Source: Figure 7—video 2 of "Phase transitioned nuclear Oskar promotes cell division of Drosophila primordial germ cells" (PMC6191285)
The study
The authors examine germ granules, RNA-protein particles found in the cytoplasm and nuclei of early primordial germ cells (PGCs), and ask what the nuclear ones do. Oskar is the protein that organizes the germ plasm at the embryo's posterior pole. Using CRISPR, they deleted a predicted nuclear localization sequence (NLS) from the oskar gene.

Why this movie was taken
It shows a live embryo from an oskar∆NLS mutant mother; Figure 7—video 1 is the heterozygous control. Single panel, light-sheet microscopy of the posterior pole, which is at the right. His2Av:mRFP (red) marks chromatin; Vasa:GFP (appears yellow here) marks germ plasm. Embryos were collected before PGC buds formed and imaged until nuclear cycle 14, when somatic cells form. The text gives one 3D stack every 2 min; the printed clock runs from 0 to 50 min. Whether clock zero is the first bud is not stated. No scale given.

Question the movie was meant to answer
How do the Vasa:GFP-associated nuclei at the posterior pole behave over time, in number, timing of any divisions, and position?

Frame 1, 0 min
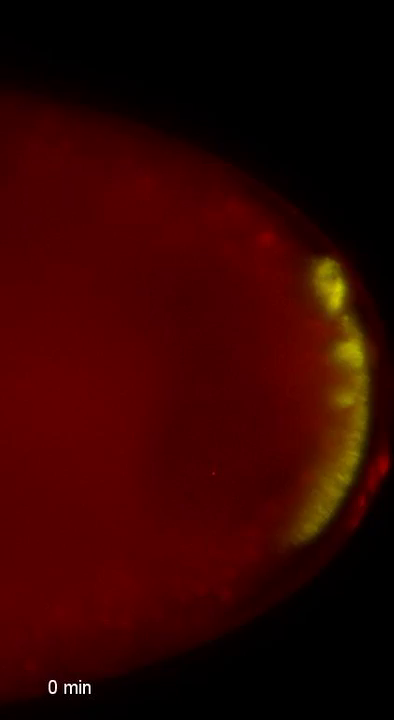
The posterior pole of this syncytial embryo still holds its germ plasm mostly as a cortical cap, and parts of the cap seem to be starting to gather around arriving nuclei. Oskar, made in the mother's ovary, builds this cap by recruiting Vasa and germline RNAs into granules. Normally nuclei dividing in the shared cytoplasm reach the pole at about cycles 8-9, and their centrosomes and astral microtubules draw in the granules. The nuclei then bud out and are pinched off as PGCs, which divide a few times, out of step with the soma, and then stop. Somatic nuclei carry on synchronously until they cellularize in cycle 14. Some granules also form inside PGC nuclei; deleting Oskar's NLS tests whether the nuclear ones influence those divisions.

Here Vasa:GFP forms a continuous crescent interrupted by one dense oval mass at its edge, with dimmer patches inside, and two smaller clumps bulging inward. That is what germ plasm collecting at centrosomes would look like, but His2Av resolves no nucleus within any of them, so this is inference. The diffuse His2Av is probably the maternal histone pool with yolk autofluorescence. No separate PGCs are evident, so the cap itself assembled without Oskar's NLS.

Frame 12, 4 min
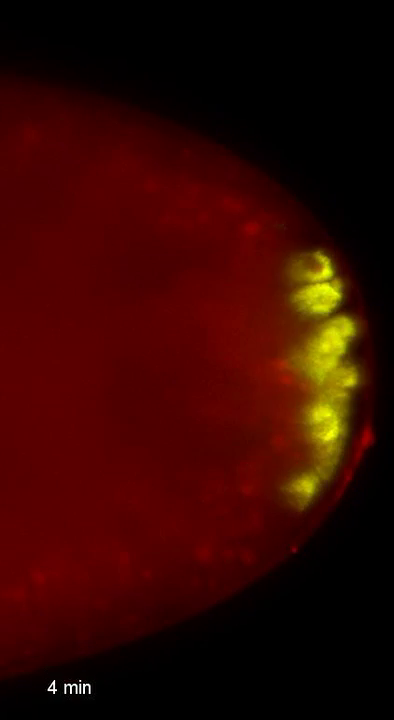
The germ plasm is leaving the cortical cap and collecting around individual nuclei, which are starting to bud. At the cap's edge, Vasa:GFP now forms a shell around a Vasa-poor core with faint His2Av, most likely a nucleus. This strengthens the earlier inference that the masses collect around nuclei. A cleft separates this shell from a second dense mass beside it; the pair could come from one nucleus dividing or from a neighbour entering the plane, and no mitotic chromosomes are resolved to decide.

The change spreads unevenly. By 2 min the shell and a small outward bulge had appeared while much of the cap was still smooth; by 4 min that stretch too had broken into clumps. In wild type, dynein carries granules along astral microtubules to centrosomes, and the same process probably acts here. Faint His2Av spots beneath the cap may be further nuclei. Gathering and early budding evidently proceed without Oskar's NLS, but complete pinching-off is not shown.

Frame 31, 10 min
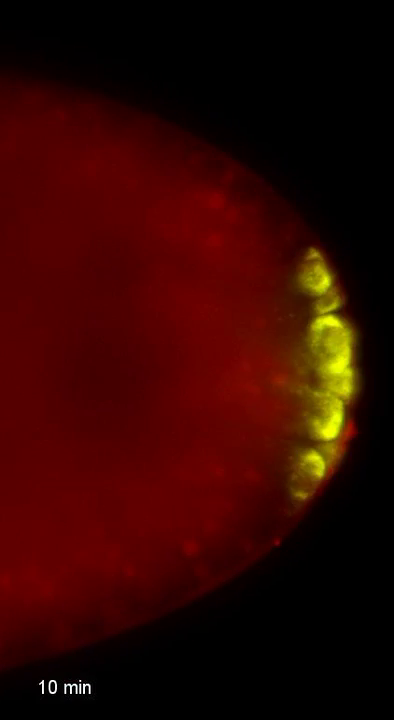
The germ plasm is being divided into rounded buds, each probably built around one nucleus. Vasa:GFP has drawn out of the inward-bulging clumps into a thinner row of bodies that now lie almost against the envelope, as expected if buds push out into the space around the embryo. The masses were still ragged at 6 min; by 8 min two had become oval shells around Vasa-poor cores, and by 10 min sharp curved clefts separate several neighbours.

In the larger shells Vasa is densest at opposite ends, along the surface. Granules held at two centrosomes flanking a nucleus would give this pattern, perhaps ahead of mitosis, but His2Av resolves no chromosomes and I cannot count a division. In wild type, one furrow, set by the spindle, splits a dividing bud in two, while a separate bud furrow that does not need the spindle pinches the buds off the embryo during cycle 10 [PMC13390627]. The clefts between neighbours could be early furrows of either kind. Faint Vasa persists on the inner side, so separation may be incomplete. The mutant still shapes PGC-like buds, and the edge pair's origin remains unresolved.

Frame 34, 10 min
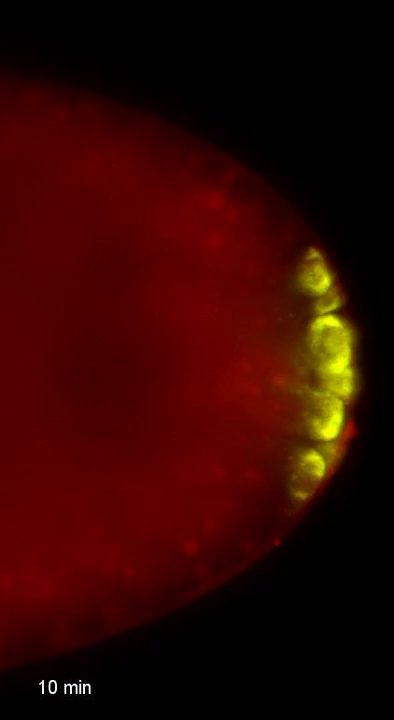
The buds show no change here: the printed clock still reads 10 min, and every Vasa:GFP shell, cleft and faint His2Av spot is in the same place. This is almost certainly the same 3D stack shown again, since stacks were taken only every 2 min, so the stillness does not mean the germ plasm has paused or the nuclei have stopped cycling.

The state of the pole therefore stands as described: germ plasm is partitioned into bud-like bodies, several with Vasa-poor cores that are probably nuclei, and faint Vasa remains on their inner side. No division or completed pinching-off can be added. The next stack could test whether the uneven Vasa within the larger shells reflects granules at paired centrosomes. If so, those shells should elongate and split, ideally with His2Av separating into two masses.

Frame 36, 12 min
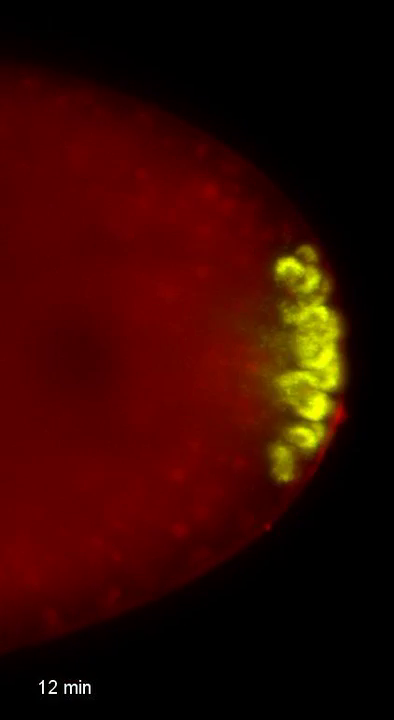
Several buds now look as though they are preparing for or undergoing nuclear division, with germ plasm gathered at two poles. At one edge of the group, two dense Vasa:GFP crescents face each other across a Vasa-poor gap. Near the middle, a shell has lengthened obliquely inward, with a dense cap at its outer end, a looser band at the other and faint His2Av between. Granules held at both spindle poles would look like this, so the paired-centrosome idea gains support.

The row has thickened inward and contains more separate Vasa bodies than at 10 min, including a small oval at the opposite edge that is brighter at both ends. Division could add bodies, but so could neighbours entering view as the embryo shifts slightly. His2Av shows no chromosome separation, so I cannot count divisions. Faint Vasa still extends inward, so some germ plasm probably remains outside the buds.

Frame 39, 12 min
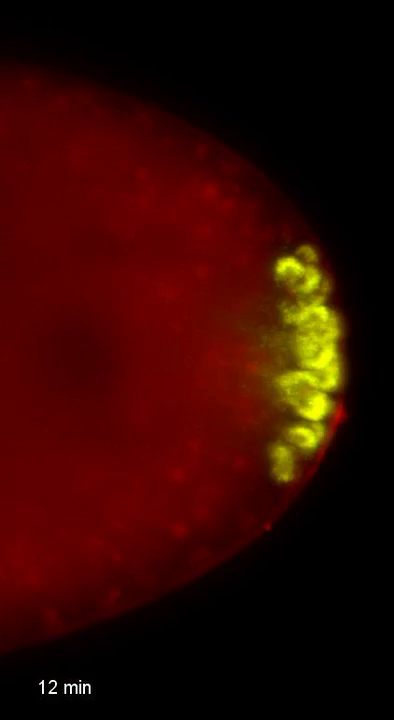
The germ-plasm buds show no biological change here. The clock still reads 12 min, and every Vasa:GFP shell, facing crescent and His2Av spot keeps its shape and place, so this is almost certainly the same stack shown again. It neither supports nor weakens the idea that some buds are dividing, and it does not show a mitotic pause.

The same stack does show the state of the soma. Faint compact His2Av bodies now lie inside the darker, yolk-poor rim of both flanks, most clearly in a loose row along one side. At 8 min that rim was almost empty; a few bodies had appeared in it by 10 min, mostly near the pole. They carry no Vasa shells and are probably somatic nuclei at the cortex, visible because they have just arrived or because their chromatin has condensed. Larger spots deeper inside could be yolk nuclei or yolk autofluorescence. In wild type, somatic nuclei reach the surface around cycle 10, so this would fit cycles 10-11, but the embryo has shifted since 10 min and the cycle cannot be fixed from such faint spots.

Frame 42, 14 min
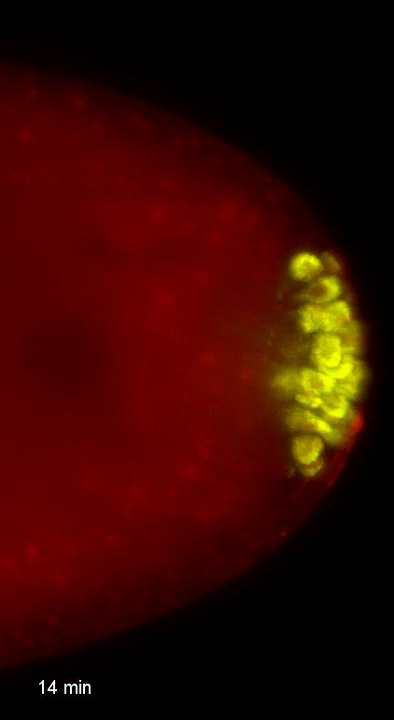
Several buds have probably just passed through mitosis, and their daughters are rounding up around re-formed nuclei. The two Vasa:GFP crescents that faced each other at one edge have moved apart. One is now a compact ball and the other a shell around a Vasa-poor core with His2Av signal. The lengthened middle shell has given way to smaller, cleft-separated bodies, one with a similar core. If granules ride with the spindle poles, each daughter would inherit a share and re-form a shell as its nucleus returns to interphase. Two minutes is enough for anaphase and telophase at this stage.

The pole now holds more, smaller bodies, packed in places two deep, which fits division. The embryo has also shifted, so neighbours may have entered the plane, and no separating chromosomes are visible. I would therefore call a division round likely, without a count. Germ plasm can evidently be partitioned again without Oskar's NLS. Dim Vasa still trails inward, so some probably remains outside the buds.

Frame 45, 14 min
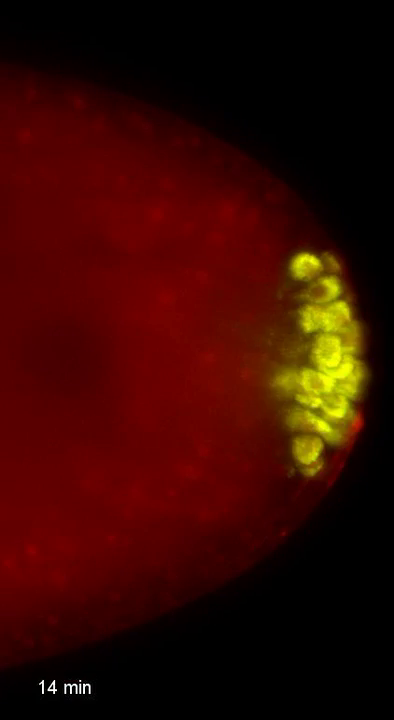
The germ-plasm buds show no biological change here. The clock still reads 14 min and every Vasa:GFP body and His2Av spot keeps its place, so this is almost certainly the same stack shown again. It adds nothing for or against the division round inferred at 14 min, and it does not show that the nuclei have paused.

Within this stack, neighbouring buds differ. Some are Vasa shells around a clear core, one of them with distinct His2Av, while others are compact and coreless. The buds may be at slightly different cell-cycle stages, or the plane may cut some through the nucleus and others through their granule-rich edge. If the coreless bodies are daughters just out of mitosis, their nuclei should swell and open Vasa-poor cores in the next few minutes. Bodies that had merely come into view need not change together in this way.

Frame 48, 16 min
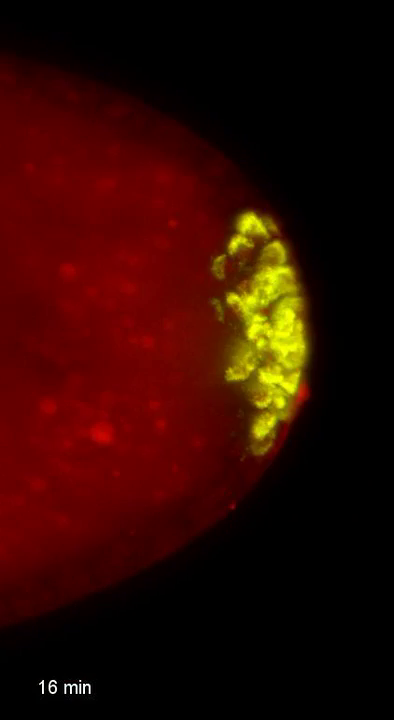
The germ plasm has been reorganised again, from rounded shells into angular clumps, short bands and crescents, and the buds are probably still in mitosis or pinching off. Most Vasa-poor cores have gone. Vasa:GFP is now densest along the envelope, while smaller pieces reach inward, and two thin crescents lie apart at the inner edge. One crescent faces the outer bodies across a Vasa-poor gap with faint His2Av, as granules held at opposite spindle poles might.

The coreless bodies did not open cores together as I predicted, so my 14 min reading of daughters already back in interphase now looks premature; unsynchronised divisions could still be in progress. The embryo has also moved by about two pole-bud widths since 14 min, so a different plane may explain part of this, and individual buds cannot be traced. His2Av shows no separating chromosomes.

The inner crescents could equally be germ plasm left outside the buds. The compact bodies seen in the cortical rim at 12-14 min have mostly faded into faint, diffuse patches. Somatic nuclei decondensing after a mitosis would look like this, though the changed plane could also hide them.

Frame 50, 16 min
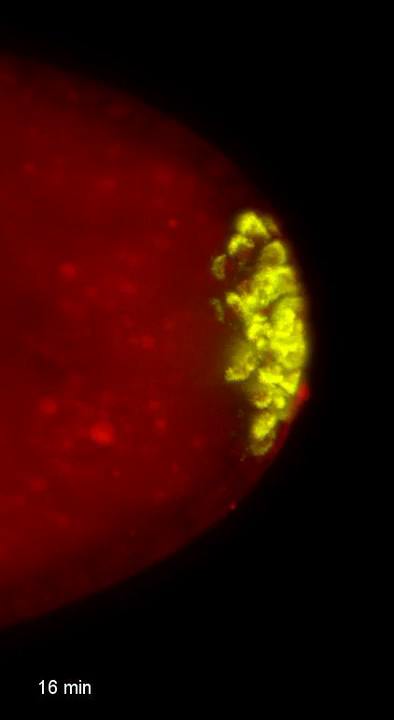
The germ-plasm buds show no biological change here. The clock still reads 16 min, and the angular Vasa:GFP clumps, the two inner crescents and the interior His2Av spots all keep their shape and place, so this is almost certainly the same stack shown again. It neither supports nor weakens an ongoing mitosis, and it is not evidence that the nuclei have paused.

The same stack does bear on what the interior spots are. They differ widely in size and sharpness and are scattered deep in the yolky centre, whereas somatic nuclei dividing in step should look alike. Depth and blur could explain some of this, but yolk bodies, or nuclei that in wild type stay behind in the yolk, probably contribute. They are therefore a poor guide to the somatic cycle. If the buds are in mitosis, later stacks should show Vasa shells re-forming around clear cores.

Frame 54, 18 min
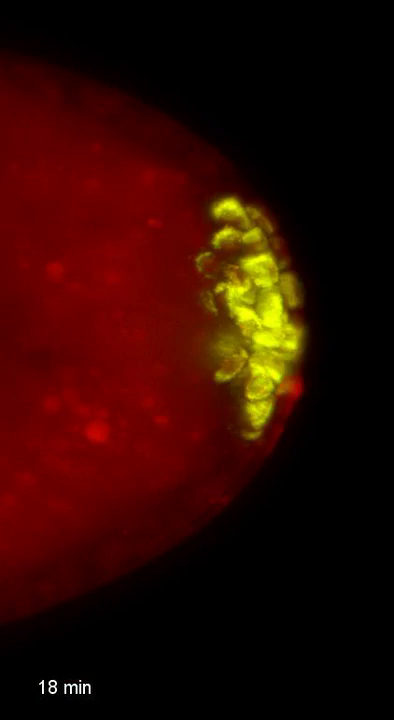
Several buds are probably returning to interphase, with germ plasm closing again around re-formed nuclei. This is the outcome I proposed if they were in mitosis at 16 min. Near one edge, a ragged clump has become a rounded Vasa:GFP shell with a paler core, and the inner clump nearby has opened into two flanks around a core with His2Av signal. Elsewhere, blocky bodies now have sharper borders, as though furrows have deepened between neighbours, but separation from the yolky cytoplasm is not shown.

One inner crescent now curls around a faint His2Av core, so it probably belongs to a nucleus rather than being stray germ plasm; the other remains a sliver. Dimmer bodies now lie along the envelope, outside the bright ones. They could be cells that inherited less Vasa, or cells partly out of the plane, since the whole embryo has shifted again.

Without Oskar's NLS, germ plasm still re-forms around nuclei. The number of divisions remains uncounted.

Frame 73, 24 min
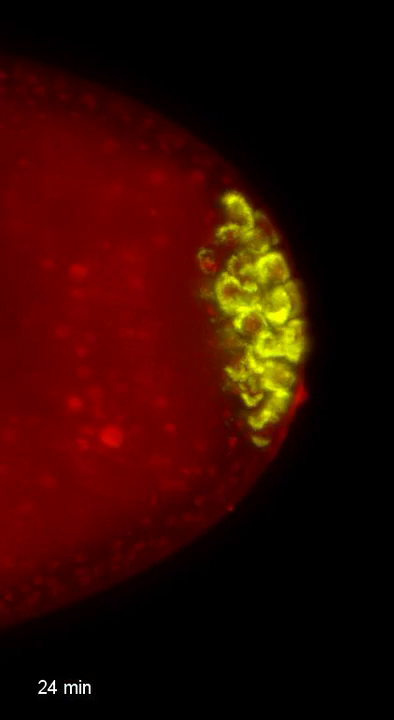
The pole cells are mostly in interphase while the somatic nuclei go through mitosis, so the two populations now seem out of step, as in wild type. From 20 min, Vasa:GFP opens into shells and C-shapes around rounded cores, and by 24 min several cores hold clear His2Av. This supports the return to interphase proposed at 18 min. Cells at the inner edge may differ: one small ring has tightened around brighter His2Av, and a pouch-like shell farther along has become ragged, so some may be entering mitosis.

In the soma, bright compact His2Av bodies appear along both flanks between 20 and 22 min, some of them elongated, where only dim patches lay before. By 24 min they are smaller and dimmer. On one flank they are also more numerous, about 44 against 30, and several lie in close parallel pairs. Condensation followed by chromosome separation explains this better than a sudden arrival of nuclei, although individual sisters cannot be followed. The division comes about 10 min after compact bodies were seen in the cortical rim, a plausible spacing for two successive syncytial cycles.

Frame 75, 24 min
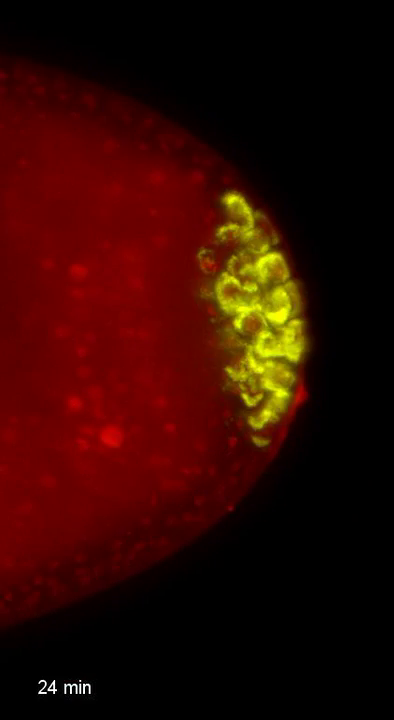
The pole cells and somatic nuclei show no biological change here. The clock still reads 24 min, and every Vasa:GFP shell and His2Av body keeps its place, so this is almost certainly the same stack shown again. It neither strengthens nor weakens the inferred somatic mitosis, and it does not show a pause in either population.

The same stack does show where the somatic nuclei sit. The small His2Av bodies on both flanks lie within a darker rim around the brighter yolky centre, which is probably the yolk-poor cortical cytoplasm where syncytial nuclei divide. That makes them better guides to the somatic cycle than the scattered interior spots. A few His2Av spots without a Vasa shell also lie just inside the pole cells and could be somatic nuclei or yolk nuclei. If the flank nuclei have just divided, they should soon swell into rounder, more uniform interphase nuclei.

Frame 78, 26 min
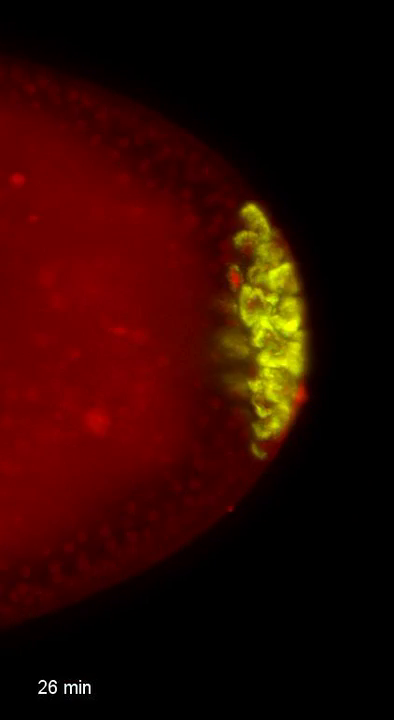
The somatic nuclei have probably re-formed after mitosis and are returning to interphase. As predicted at 24 min, the His2Av bodies on both flanks now look rounder and more evenly sized. In the same step the yolk draws back from the pole by about one pole-cell diameter, leaving a wide yolk-poor zone, and the pole-cell cluster is pressed toward the envelope, its Vasa:GFP area falling by about 15%. Marks on the envelope stay put, so the contents moved rather than the whole embryo. In wild type, mitotic waves are followed by nuclear displacements [PMC3813724]; cytoplasm flowing to the pole after this division could compress the cluster here, but that is a guess.

Among the pole cells, the small inner one is probably in mitosis: its His2Av is the brightest in the cluster and drawn into a compact, elongated body beside sparse Vasa. That fits condensed chromatin, but no separation is visible. A neighbouring shell keeps its open core, so the cells do not appear synchronous. Blurred Vasa on the yolk side could be out-of-plane pole cells or germ plasm left in the soma.

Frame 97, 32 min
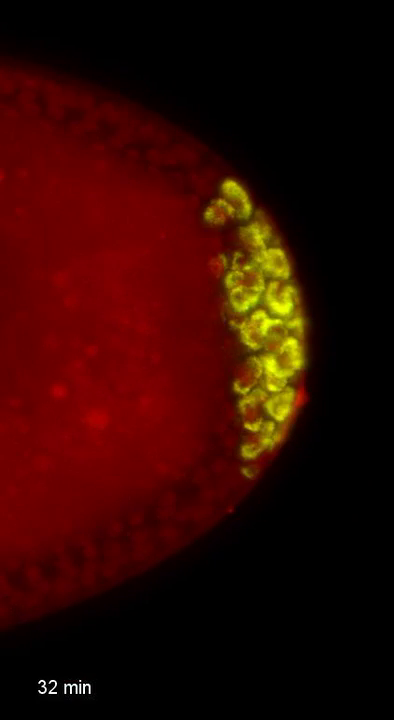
The pole cells are mostly in interphase and now look like rounded, individual cells. By 28 min the yolk edge has returned almost to its 24 min position and the cluster has spread out again, so the compression at 26 min was brief. From 28 to 32 min, Vasa:GFP opens into rings and C-shapes around cores with diffuse His2Av, and dark gaps sharpen between neighbours, as expected if furrows have deepened. At one edge, a C-shaped shell closes around its nucleus by 30 min. In the inner row, an elongated mass resolves into two touching rings. They could be sisters or two neighbours coming into view, because no separating chromosomes are seen.

The small inner cell's compact His2Av becomes broader, dimmer and ragged by 28 min, close to where its nucleus lay at 24 min, with only sparse Vasa around it. It was probably condensed only briefly, as in a mitosis, but the contents moved in this step and no sister is seen. The blurred Vasa on the yolk side vanished as the cluster moved back, so it was probably out-of-plane pole cells.

Flank somatic nuclei are broader and more closely packed, consistent with interphase swelling after their division.

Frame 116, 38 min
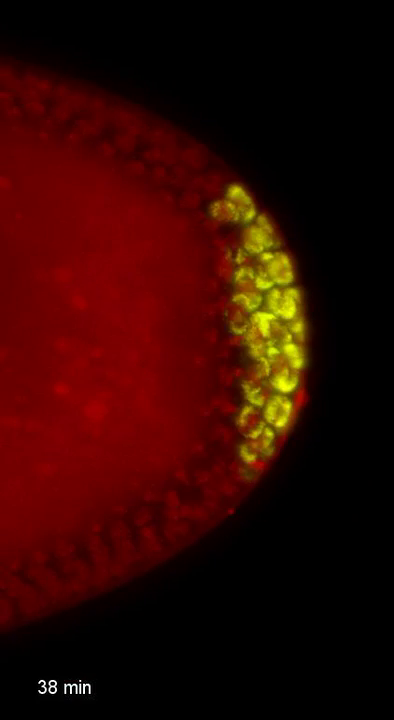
The somatic nuclei are still in a long interphase and only starting to condense at 38 min. Through 36 min the flank nuclei stay broad and dim. At 38 min they sharpen slightly, mainly on one flank and near the pole, while those on the other flank barely change; small His2Av spots without Vasa:GFP shells also become discernible beneath the pole cells. This fits early prophase, with no mitotic figures yet. About 16 min since the previous division without another mitosis fits the lengthening late syncytial cycles of wild type.

Most outer pole cells keep rounded outlines and Vasa shells. At one tip of the cluster, however, a short, bright bar of His2Av appears at 36 min and persists at 38 min, lying between a Vasa crescent and a dimmer Vasa body. A pole cell in mitosis ahead of the soma could look like this, though the bar lies close to the envelope and its cell is not outlined. In the inner row, the two touching rings give way by 34 min to one mass with scattered Vasa, which opens around a core by 36 min and resolves into smaller bodies by 38 min. That could be an asynchronous division or overlapping neighbours.

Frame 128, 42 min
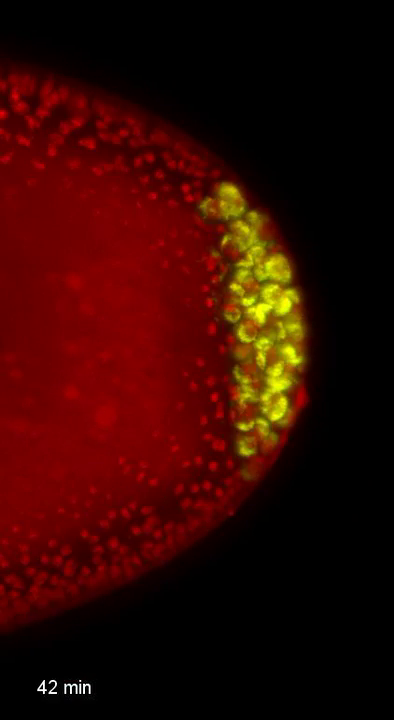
The somatic nuclei divide in a wave that spreads from the pole, while most pole cells stay in interphase. By 40 min His2Av has sharpened into bright, irregular, often elongated bodies along both flanks and beneath the pole cells, as condensed chromosomes would look. By 42 min those near the pole, and all along one flank, are small, rounder and more numerous, probably daughter nuclei after telophase. Farther from the pole on the other flank they are still large, bright and elongated, so they lag by roughly one stack. In wild type, mitotic waves start at the two poles and end in the middle [PMC3616919], and the mutant soma keeps that order. The Vasa-free nuclei beneath the pole cells change with the wave, which strengthens their somatic identity.

The division comes about 18 min after the previous one, which suits wild-type cycle 13, so cycle 14 may be starting. If so, these nuclei should swell and not divide again.

Most pole cells keep diffuse His2Av within Vasa:GFP shells, so cellularization probably insulates them from the somatic cycle without Oskar's NLS. The bright bar at the cluster's tip is gone by 40 min, when a compact nucleus lies in a dim pole cell nearby; a division there is possible but not resolved.

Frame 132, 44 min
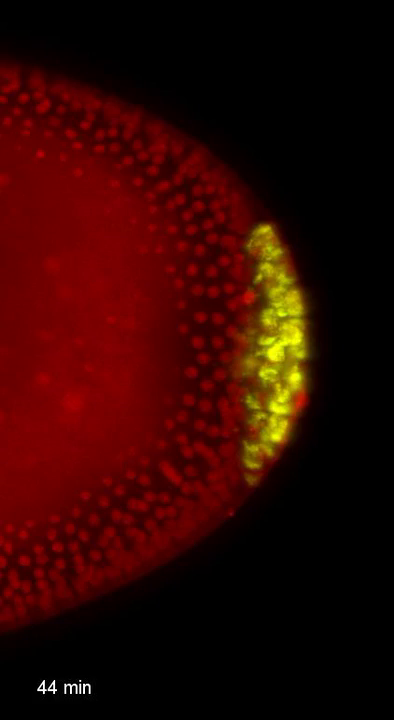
The somatic nuclei are returning to interphase, probably starting cycle 14. Near the pole the small, bright His2Av bodies of 42 min have become larger, dimmer, rounder and evenly spaced, as expected when daughter chromatin decondenses and nuclei swell. Along the flank that lagged, the elongated bodies have now become small and round, so the mitotic wave has passed through the whole field. A few elongated bodies nearer the pole on one flank could be overlapping nuclei or late-separating sisters. No furrows are visible, so somatic cellularization is not shown.

The pole cells are pressed into a thinner lens against the envelope, with Vasa:GFP area down by about a quarter and few clear shells, so individual cells cannot be followed. The yolk has also withdrawn, leaving a wide yolk-poor zone filled with nuclei. Two spots on the envelope stay put, so the contents moved within it. The same pairing of yolk withdrawal and a compressed cluster occurred at 26 min, also just after a somatic division, so it probably belongs to the mitotic cycle. Cytoplasm flowing to the pole behind the mitotic wave could cause it, but no flow is measured here. It need not mean cell division or loss.

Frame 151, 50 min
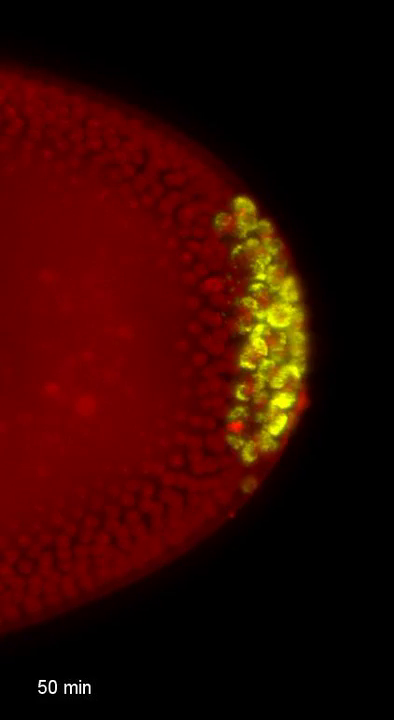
The somatic nuclei stay in interphase, as expected early in cycle 14. By 46 min they are broader and dimmer, and by 50 min they almost fill the cortex with narrow dark gaps between them, supporting the swelling predicted at 42 min. Eight minutes is too short to prove that division has ended, and no cellularization furrows are resolved.

The pole-cell cluster has relaxed most of the way from the thin lens of 44 min, and rounded Vasa:GFP shells with His2Av cores and sharp gaps are visible again, so the flattening was largely temporary. The dim Vasa body at one tip, already there from 36 min, now stands slightly apart and may be a detached pole cell. Fine Vasa specks beside the Vasa-free nuclei are probably germ plasm left in the soma.

One inner pole cell is probably in mitosis. Its His2Av forms a bright bar at 46-48 min, about twice as long as wide, with a cap of Vasa on each face, as a metaphase plate between two granule-carrying spindle poles would look. By 50 min the bar is shorter and brighter, and no daughters separate, so a slow or blocked division, a rotated plate or dying chromatin all remain possible. Whether losing Oskar's NLS reduces divisions requires counts against the control.

